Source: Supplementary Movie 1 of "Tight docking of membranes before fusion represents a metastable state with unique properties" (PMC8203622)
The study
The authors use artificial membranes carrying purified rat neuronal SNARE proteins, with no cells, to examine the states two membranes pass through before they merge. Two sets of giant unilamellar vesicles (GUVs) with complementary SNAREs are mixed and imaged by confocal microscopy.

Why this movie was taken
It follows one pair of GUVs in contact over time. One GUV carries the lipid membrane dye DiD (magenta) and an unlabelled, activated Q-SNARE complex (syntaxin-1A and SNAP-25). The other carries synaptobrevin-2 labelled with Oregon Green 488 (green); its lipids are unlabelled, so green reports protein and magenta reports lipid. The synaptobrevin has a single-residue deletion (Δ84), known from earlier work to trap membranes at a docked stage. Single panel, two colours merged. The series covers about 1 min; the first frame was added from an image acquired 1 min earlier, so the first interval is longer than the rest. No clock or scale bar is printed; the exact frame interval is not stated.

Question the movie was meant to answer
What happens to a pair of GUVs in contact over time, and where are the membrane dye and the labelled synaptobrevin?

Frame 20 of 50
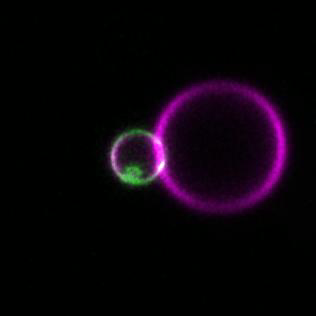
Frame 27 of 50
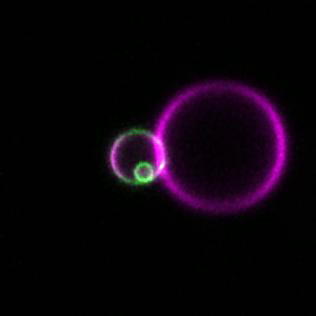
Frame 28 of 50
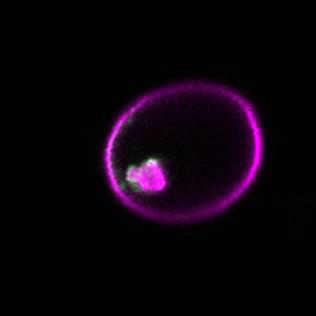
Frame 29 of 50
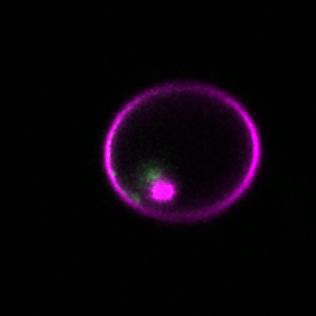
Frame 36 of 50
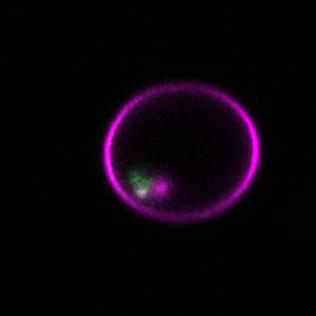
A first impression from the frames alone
Fusion leaves the contact patch behind as an internal membrane body, implying opening around the rim. Frame 27 shows two separate outlines. Frame 28 shows one outline enclosing a crumpled, solidly DiD-filled body edged with synaptobrevin on one side, roughly as wide as the former patch was long. By frame 29 it is compact and rounded. Inference: the opening formed at the SNARE-rich edge and ran around the patch, excising it; the flat filled look in frame 28 could be the disc seen partly face-on, and the later rounding could be folding or sealing of its free edges. A pore that simply widens from the patch centre should not leave such a body. Rim-excision outcomes are known from yeast vacuole fusion, so seeing one with only SNAREs and lipids is notable.

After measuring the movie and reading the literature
Fusing vesicles leave membrane from contact patch inside
In two of two filmed fusions between artificial vesicles carrying only nerve-terminal fusion proteins, a lump of membrane was left inside the merged vesicle, and in one of the two the former contact patch was caught hanging as a flap from one edge just before the lump appeared.

Two artificial vesicles, one with dyed lipid and one with labelled synaptobrevin, touch over a patch about 2 um wide and fuse. What becomes of the patch? The decisive tests (z-stack, fast imaging, contents dye, counts over many pairs) cannot be run on these files, so the mechanism stays open.

In the main movie fusion happens within one frame interval, printed as 123 to 124 s. Just before it, synaptobrevin is lower in mid-patch (462) than on the free small vesicle (836) and higher at the two edges in the section (1481, 1060), although oblique wall may inflate the edges. Lipid dye over the patch is at least 1.5 times the free wall, so the patch is mostly two bilayers rather than one diaphragm. In the next frame one outline encloses a lobed, dye-filled body, 44 x 36 px, whose main lobe is about patch-sized; it is smaller and rounder one frame later. The larger vesicle's lumen had been clear in that plane. The first reader's observation stands, with two cautions: red is saturated in frames 28-30, and the small vesicle already held a green internal vesicle that probably supplies the green edge.

The main movie does not show how the patch was cut. Supplementary Movie 2 shows more. Its patch spans about y=120 to 161. In frame 18 the lower part is missing and a flap carrying both labels hangs from the upper neck, with no comparable stub visible below. In frame 19 a rounded body lies where the flap was, with dye sum 62,700 against 73,800. Opening at one edge, with the patch kept as a flap, is the simplest reading. So a body is left in 2 of 2 events and a flap is seen in 1 of 2.

Several measurements do not help this reading. The flap is shorter than the patch (33 against about 42 px). Green falls from flap to body. The main-movie body holds roughly 1 to 3.5 times the patch's expected dye, and Movie 2's sums triple at frame 21 as focus changes and other membrane joins. Extra membrane may therefore contribute, and the first pore may not have formed exactly at the rim.

The paper prints flap and bodies in Fig. 2 but labels them only 'full fusion'; its Discussion merely proposes that stalks start at the contact edge. Excision of boundary membrane is known for yeast vacuoles, and rim or vertex pores are known from theory and microscopy. This is a new case of a known kind. An earlier diaphragm study could not be opened, which limits the novelty claim.

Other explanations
1. Pre-existing internal or out-of-plane membrane swept into view (0.15 for the main movie, 0.05 for Movie 2). For: the small GUV of the main movie held an internal vesicle; Movie 2 has out-of-focus magenta haze; one plane cannot exclude it; the main body may hold more DiD than the patch. Against: clear lumens in plane, appearance at fusion, and in Movie 2 a flap at the same place in the preceding frame.
2. Pore starting away from the edge (0.1 main, 0.12 Movie 2). For: the first pore is unresolved and the Movie 2 flap is about 9 px shorter than the patch, so some patch was lost or tilted out of plane. Against: a symmetric central pore predicts stubs at both necks, and only one is visible. An off-centre pore that reached one edge first cannot be separated from true rim opening.
3. Excess area folding inward after fusion (0.08 main as the main source; may contribute in both). For: the fused outline is an oval of about 74 x 65 px semi-axes, and the body exceeds the patch. Against: the body is present in the first fused frame, and Movie 2 shows the flap before rounding.
4. Sub-case of the main claim: rupture of an extended single-bilayer diaphragm at its rim (0.1). Against: patch DiD is at least 1.5 times the free wall in the main movie; Movie 2 was tightly docked by the authors' label, without an annotated hemifusion step.
5. Display artefact or splice (below 0.02). Only frames 1-5 are duplicated. Saturation affects amounts, not existence.

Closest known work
NEAREST OPENED: PMC6299085, yeast vacuoles: SNAREs and lipids gather in a vertex ring, fusion at the ring excises the encircled boundary membrane as an intralumenal fragment (credited there to Wang et al. 2002, Cell, not opened). Same: patch membrane left inside after edge fusion. Differs: native organelles with the full vacuole machinery. Left as new: a similar outcome in 2 of 2 filmed SNARE-plus-lipid GUV fusions, and a visible half-cut flap in 1 of 2.
PMC8071795 (opened), review: pores at the rim of a diaphragm or the vertex of a contact zone; its Fig. 3b reproduces direct microscopy of a rim pore after diaphragm rupture (Nikolaus et al. 2010). Differs: no excised two-bilayer patch in SNARE GUVs in the passages read. Nikolaus 2010 itself (PMC2849057) is not in the collection and may already show something similar.
PMC11365115 (opened): theory, pores prefer the diaphragm rim.
PMC5374201 (opened, passages): SNARE GUV pairs, hemifusion and full fusion; no internal body in passages read.
PMC5986196 (opened, passages): same mutant in liposome docking; nothing on remnants in passages read.
PMC3677693 and PMC1592642 tried, not available.

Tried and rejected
Circle-overlap estimate of the patch chord rejected: it gave 0-18 px and fell to 0 at frame 27 because the contact is bulged; green edge peaks and DiD brightening were used instead. Volume and area balance not pursued: the third axis is unseen. Fading of the body after frame 31 not read as dissolution, since z-drift gives the same. Movie 2 body sums jump about 3-fold between frames 20 and 21 (51,000 to 154,000 red) as the body sharpens and green-rich membrane joins; this goes against simple conservation of one patch and shows that single-plane sums depend on focus, so only frames 18-19 were compared. The green edge in frame 28 was not taken as proof of rim SNAREs, because the internal green vesicle was nearby. Movie 2's modest green edge peaks (850-890 against 640-700 mid-patch) were not taken as rim enrichment, because the diverging walls add signal there.

